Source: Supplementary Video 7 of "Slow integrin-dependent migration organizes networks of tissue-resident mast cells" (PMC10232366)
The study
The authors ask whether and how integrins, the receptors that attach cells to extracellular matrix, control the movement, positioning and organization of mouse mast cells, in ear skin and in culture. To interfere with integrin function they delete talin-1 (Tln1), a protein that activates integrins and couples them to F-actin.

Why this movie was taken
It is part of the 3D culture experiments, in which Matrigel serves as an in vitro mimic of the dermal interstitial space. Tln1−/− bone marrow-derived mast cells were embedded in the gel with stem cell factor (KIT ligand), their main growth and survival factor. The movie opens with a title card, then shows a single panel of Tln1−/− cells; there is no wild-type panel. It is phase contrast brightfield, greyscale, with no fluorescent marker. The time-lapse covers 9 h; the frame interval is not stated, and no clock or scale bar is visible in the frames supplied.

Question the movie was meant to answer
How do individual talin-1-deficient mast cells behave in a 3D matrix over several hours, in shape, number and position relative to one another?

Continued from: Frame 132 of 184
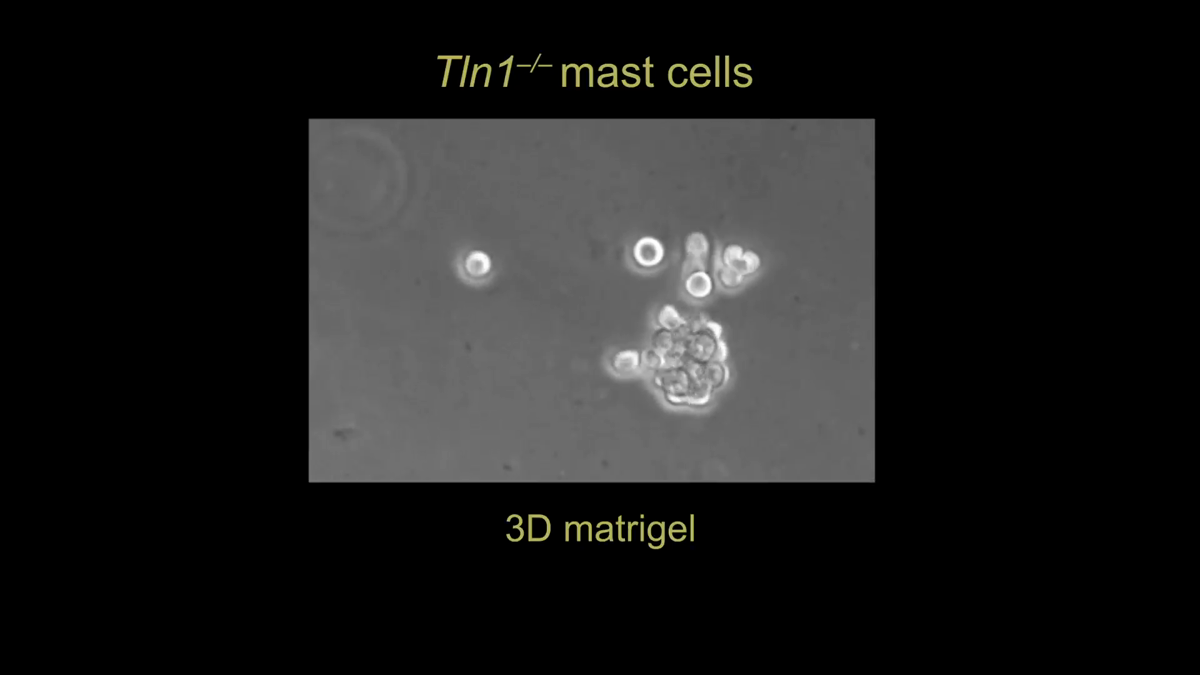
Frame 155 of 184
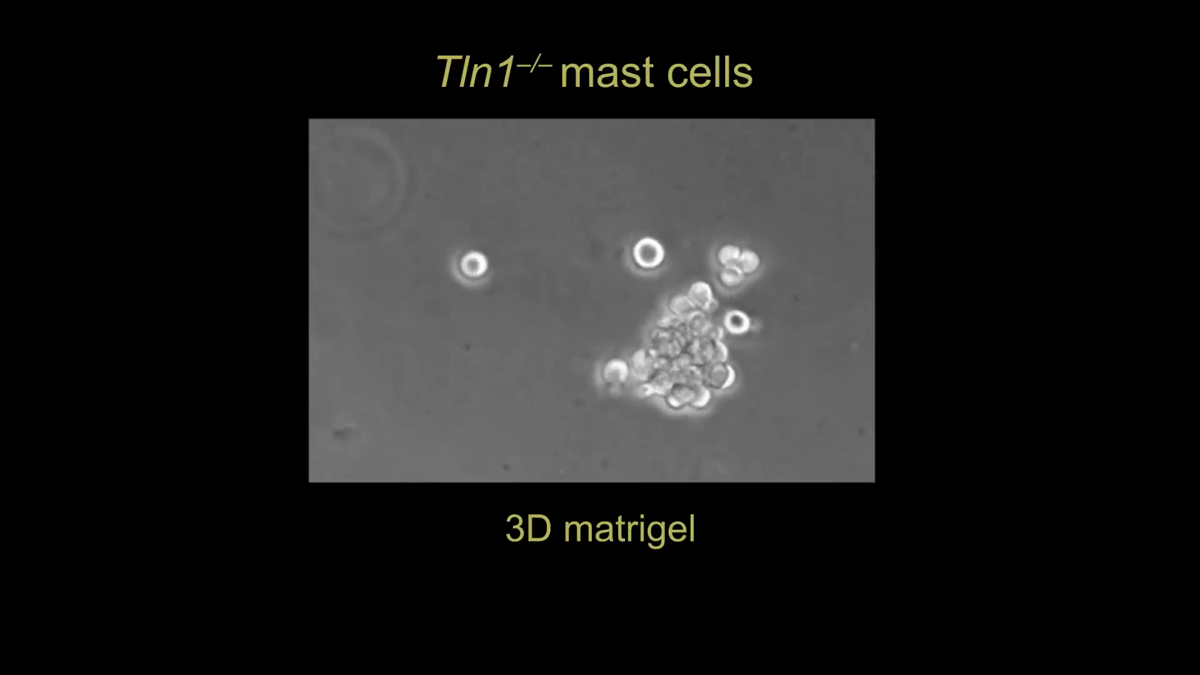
The Tln1−/− cluster is regaining cells as well as losing them, so escape is reversible. The motile cell overlaps the round second escapee at frame 136, then probably slips past it, stretches along the cluster's near edge by frames 140–143, and rounds up just beside it by frame 151. Their identities are uncertain while they overlap. The pointed cell at the cluster's top comes out to meet the second escapee, and by frame 155 both are joined to the cluster, which has loosened and extended toward them. Earlier passage may have left easier paths through the gel, and cell–cell adhesion or local cues could also favour return. Division is not needed to explain this bulge.

The flank cell shows a small front at frame 147 but remains tethered about 90 minutes after emerging, with a second cell now bulging behind it.

The neighbouring group shows three clear outlines, but an arc now crosses the cell nearest the cluster, which was plain and round before frame 132, so a fourth cell lying over it remains possible. The first escapee makes one last short excursion with a process in front by frame 138, then stays round and in place from about frame 141. It is still single and has founded no new cluster yet.

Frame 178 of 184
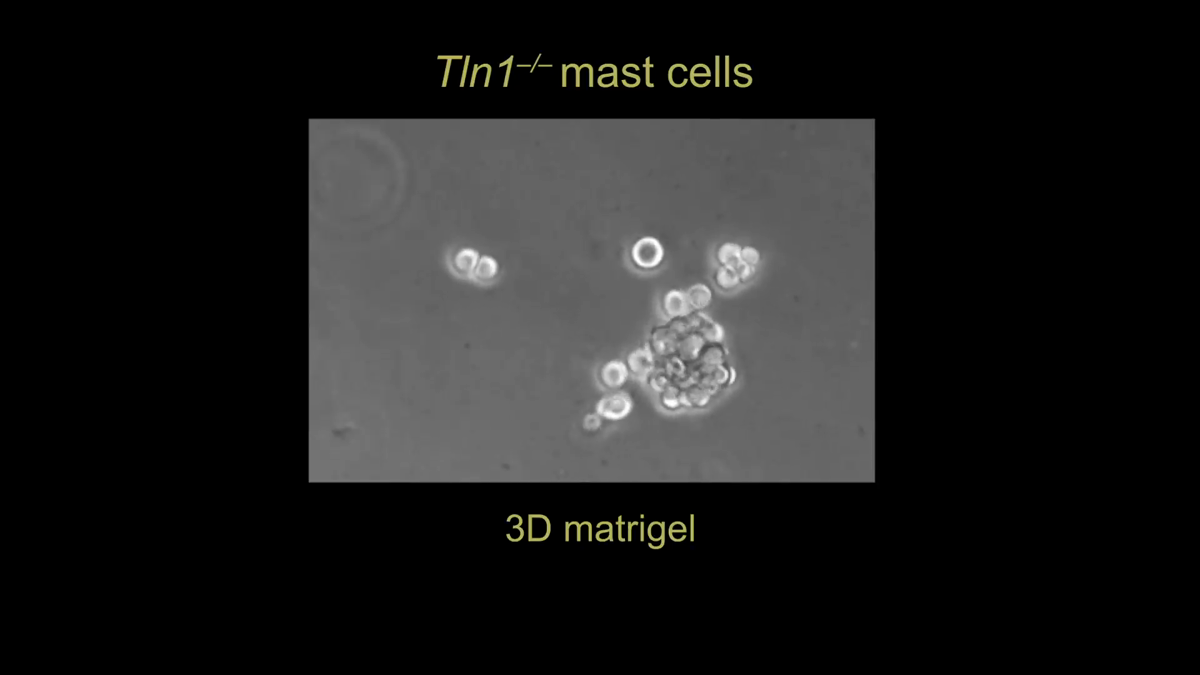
The first Tln1−/− escapee has founded a new group: between frames 166 and 167 it becomes two smaller, touching cells, with no other cell near enough to have joined it. Division is the clear reading. It had been round, without a process and in place since about frame 141, roughly 1.6 h, so it stopped migrating before dividing; the last part of that rounding is probably mitotic. The daughters stay together through frame 178, so a second colony begins as a pair, as KIT-driven proliferation without dispersal would predict.

The motile cell beside the cluster narrows to a figure-eight at frames 162–164, but its lobes merge back into one ring by 166. As with its earlier dumb-bell shape, this fits squeezing through a tight gap better than cytokinesis. It then flattens against the cluster and is no longer separable by 174.

On the flank another cell leaves process-first: a knob-tipped process at frame 157 is followed by the body, which moves out past the tethered cell by frame 174 and ends in a small round body, perhaps a protrusion bulb or cell fragment. In the neighbouring group, a cell that had overlapped another shifts into view at frames 161–164, making four. They touch throughout, but where the extra cells came from remains uncertain.

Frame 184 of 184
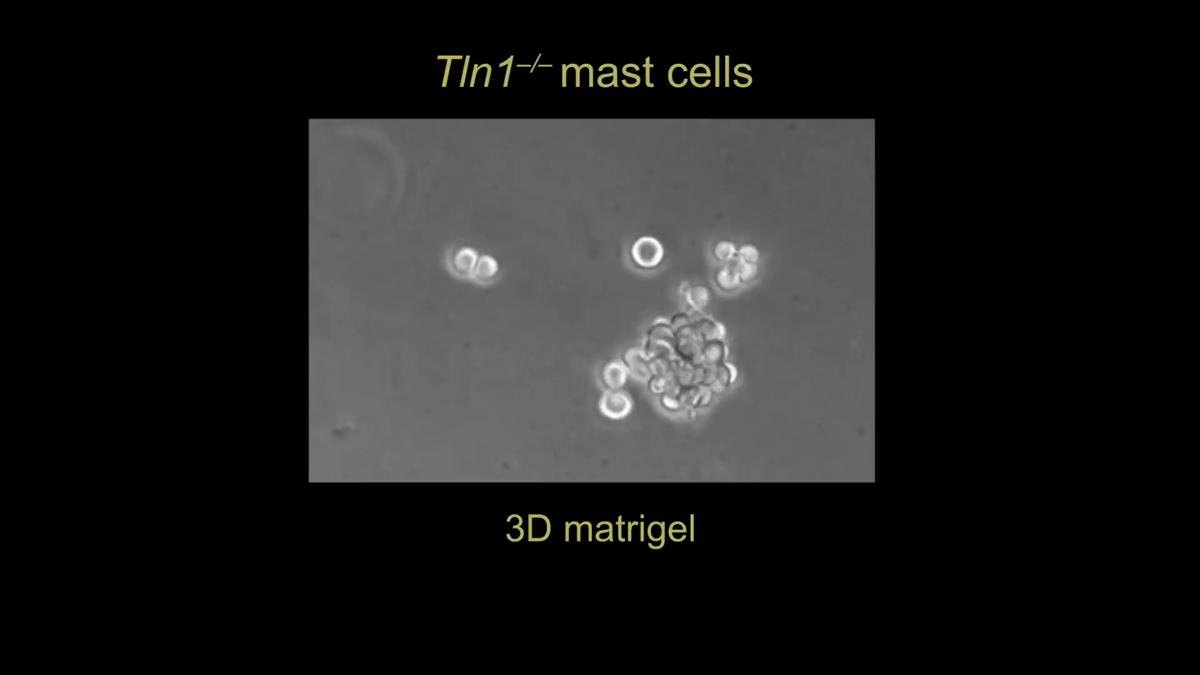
The Tln1−/− cluster takes a cell back within about 10 minutes: the brighter of the two cells at its top slides onto the cluster edge by frame 179 and is flush with its neighbours by 181. The other stays outside, joined by a narrow stalk, and puts out a small, faint knobbed process by frame 182. Re-entry probably combines cortical contraction, cell–cell adhesion and gel already opened by earlier passage.

On the flank, the small round body draws back into its cell, which is round by frame 184. It was therefore most likely a protrusion bulb rather than a fragment, and this probe failed to become a move.

The first escapee's daughters remain touching, and the solitary round cell has neither travelled nor divided. Talin-1 loss thus leaves shape change and short-range crawling possible, but lasting dispersal is uncommon here, so proliferation builds local groups. The "seed" ends as a pair, and without wild-type cells the motility deficit cannot be measured from this movie.

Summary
Without talin-1, mast cells should lack a normal integrin–actin clutch, yet KIT signalling still supports growth. Here, Tln1−/− cells divided and mostly stayed grouped, while a few crawled short distances. Times assume even playback from frame 40, about 3.75 minutes per frame. At 0 h a compact cluster of rounded cells sat near two solitary cells. At about 1.1 h a cluster cell pushed out a thin process and drew its body behind it; at 1.4 h one solitary cell divided into a touching pair. The leaver was free by 1.7 h and slowed by 2.6–2.9 h, but then shuttled back and forth along its line until about 6.3 h, when it settled as a round cell. A second cell separated by 3.1 h, and a third followed it out of the cluster at 3.7–3.8 h. From about 6 h, free cells rejoined the loosened cluster. At 7.9 h the first escapee divided into two touching cells, still together at 9 h. Actin protrusion and cortical contraction probably drove the movement.

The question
The movie answers the question partly. Most Tln1−/− cells stay rounded and near their neighbours, but individuals can elongate, leave, reverse, round up and return. Frames 58–86 show the first escape, 72–97 the second, 99–109 the third, and 132–181 contact and re-entry. Number rises clearly when the solitary cell (61–62) and the first escapee (166–167) each become a pair. The second pair supports a new colony's start; a full second cluster is not shown. Cell counts inside the original cluster are unreliable because cells overlap. With one field and no wild-type panel, neither the rarity of escape nor the motility lost can be measured here. In the study's companion 60 h Matrigel movie, wild-type daughters move apart within hours, whereas Tln1−/− daughters mostly stay touching and build clusters, so these escapes look like exceptions.

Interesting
First, escaping cells lead with a thin, sometimes forked or knobbed process (58–76, 157). They may probe for gaps and squeeze through without strong adhesion. The third cell crossed the gap in under 10 minutes along the second's route, and the first reversed along its own line, which suggests that opened gel eases passage. The sequence is clear, the mechanism a guess; image F-actin and gel displacement, inhibit myosin II or Arp2/3, block β1 integrin, and check whether any talin-2 is present.

Second, free cells regroup with the cluster (124–181), so clusters may grow by recapture as well as division. Contact is clear, but identities blur where cells overlap. Mosaic labelling with 3D tracking would separate recapture from clonal growth; adhesion blockade, or cluster-conditioned gel without a cluster, would test adhesion and local cues.

Third, one original solitary cell's position holds about four cells by frame 184, too many for ordinary doubling in 9 h. The first split halves the volume as a division should, but a third cell appears only about 3.3 h later. Hidden cells, a newcomer or closely spaced divisions could explain this; my confidence in any one is low. Nuclear and cell-cycle reporters with z-stacks would decide, and could also test whether stopping precedes division, as in the first escapee, which settled about 1.6 h before it divided.

